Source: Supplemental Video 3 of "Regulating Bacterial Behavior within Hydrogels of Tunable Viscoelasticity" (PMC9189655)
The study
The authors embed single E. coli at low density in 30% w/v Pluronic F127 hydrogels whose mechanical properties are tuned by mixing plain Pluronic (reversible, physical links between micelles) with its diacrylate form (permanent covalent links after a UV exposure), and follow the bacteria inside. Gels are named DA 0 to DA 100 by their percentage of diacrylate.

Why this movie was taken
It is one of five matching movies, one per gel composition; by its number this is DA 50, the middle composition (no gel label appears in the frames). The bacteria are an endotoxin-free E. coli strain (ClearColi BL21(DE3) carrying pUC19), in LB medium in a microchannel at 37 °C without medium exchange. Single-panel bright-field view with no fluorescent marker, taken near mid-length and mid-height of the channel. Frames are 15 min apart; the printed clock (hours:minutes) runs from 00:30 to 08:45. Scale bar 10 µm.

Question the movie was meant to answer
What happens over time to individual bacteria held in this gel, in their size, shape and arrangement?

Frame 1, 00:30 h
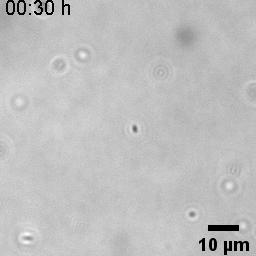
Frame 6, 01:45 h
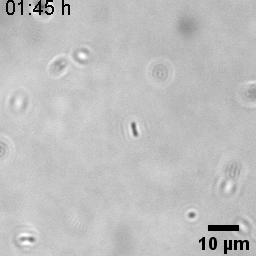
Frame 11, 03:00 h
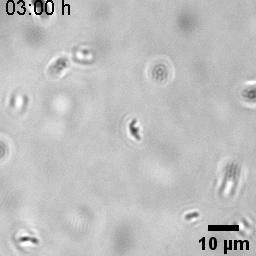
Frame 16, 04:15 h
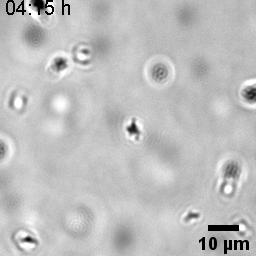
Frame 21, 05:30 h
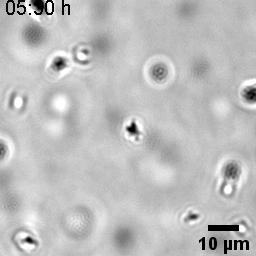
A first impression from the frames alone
Abrupt change from a single gentle bow to a multi-bend zigzag within one 15-min interval. Seen: at 02:15 the lineage is one smooth arc about 7 µm long; at 02:30 and 02:45 it is a short-wavelength zigzag with more than one bend at nearly the same span. Established: a compressed slender body supported by an elastic surround can buckle with a wavelength set by its bending stiffness and the stiffness of the surround, and septa act as weak hinges. Inference: either several septa became flexible hinges almost together, or the stored load was released in a snap-through to a higher mode. The bend spacing could then report local gel stiffness or cell length, which are distinguishable.

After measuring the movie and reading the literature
A bowed bacterial chain kinks into a zigzag
In a half-crosslinked gel, one growing, slightly bowed row of E. coli became a zigzag within 15 minutes; the source paper already prints this frame pair as its example of buckling, and whether the bends sit at the joints between cells could not be shown.

The first reader saw a gently bowed row of E. coli turn into a zigzag between two frames. In this one lineage that is correct. At 02:15 it is a single arc about 6 µm long; at 02:30 it is 6.8 µm along its curve, only 6% longer end to end, and bends in alternating directions. The shape component describing extra bends stays at noise through frame 8 and then jumps about 0.2 µm, beyond what added image noise or other thresholds produce. There is no drift jump or splice.

The cause cannot be told. The reader offered septa acting as hinges or a snap to a higher mode. For hinges, four fitted segments meet near one quarter, one half and three quarters of the length, and about four cells are plausible from growth. Two tests speak against resting on this. A smooth curve with no hinges, built from the same shape components, gives nearly the same bend positions. And the darkness dips that mark division sites in DA 25 and DA 0 do not coincide with the bends here: the strong one is at 0.38, none at mid-length. I therefore give hinges 0.45. A sudden snap also fits poorly, because the original bow kept growing through the event rather than collapsing. 'Abrupt' means only faster than 15 minutes.

What is well supported is broader: growing chains buckle. All four other gels show a straight or bowed chain becoming kinked, but none of the four shows this zigzag in one interval: DA 75 folds once, DA 100 bows then kinks, DA 25 bows slowly, DA 0 kinks gradually. The other lineage in focus in this movie bends once, and the two DA 50 examples in Figure S8 stay roughly straight at 2 h. With one colony per gel, bend spacing cannot be read as gel stiffness.

The event is already in the source paper. Figure S5 prints these very frames as 'Before buckling' and 'After buckling' with an arrow on the zigzag; Figure 2a appears to show it again; Figure 2d plots buckling times; the text describes adjacent cells deviating from the chain and forming branches. Rapid repositioning of E. coli daughters after septation and multi-bend buckling of E. coli chains in liquid crystals are also in print.

What remains is small: in one colony, the chain was already bowing for about half an hour or more before the paper's 'before' frame. A membrane marker and faster imaging of many four-cell chains would be needed to say where the bends form and why.

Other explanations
1. Higher-mode buckling of a continuous rod, smooth or by snap-through: about 0.35 that a continuous-rod mode, rather than septum hinges, set the bends. For: a smooth mode 1 + mode 3 curve gives nearly the same bend positions and no dip is seen at mid-length. Against a snap specifically (about 0.1): mode 1 kept growing (1.83 to 2.87 px) rather than collapsing.
2. Fast but continuous bending that only looks abrupt at 15 min per frame: about 0.5, compatible with either cause; no kink above noise exists at frame 8.
3. Tilt or overlap out of the focal plane projected as a zigzag: about 0.1 as main cause. Frame 9 shows no central darkening above frame 8; from frame 10 the middle darkens (to 131), so overlap follows.
4. Drift, splice or imaging artefact: under 0.03.
Bend spacing as a gauge of gel stiffness: not testable with one colony per gel.

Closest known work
Nearest: PMC9189655 itself (source, opened): the same event in the same frames, called buckling. What is left as new is only the measured bow before the 'before' frame and the bend positions, in one colony.
PMC5856753 (opened by search words): E. coli daughters on a surface elongate toward each other after septation, which favours a buckling instability and 'rapid reciprocal repositioning of the two daughter bacteria'. Differs: driven by polar adhesion, no gel.
PMC13506060 (opened by search words): E. coli chains in a nematic liquid crystal form several localised sharp bends instead of one Euler arc. Differs: critical chain lengths of about 90-170 µm, fluid surround.
PMC12152833 (opened): probiotic bacteria in Pluronic gels, citing the group's earlier ClearColi work; the passages returned do not describe buckling.
PMC4208374, PMC6533293, PMC6510852: search results only, not opened.

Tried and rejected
Septum-dip test: worked in DA 25 and DA 0, failed to match the frame 9 bends; my earlier 0.75 for septum hinges was lowered to 0.45. Segment-fit null: a smooth curve mimics the quarter-point bends. Row-centroid tracing replaced by ridge tracing. Raw curvature peaks gave false bends on straight chains. DA 0 traces in frames 15-18 lost part of the chain, so its late kinks are judged by eye. Traces after overlap (main frame 12 on, DA 75 frame 11 on, DA 100 frame 9 on) are not used for lengths. Two crops missed and were redone.

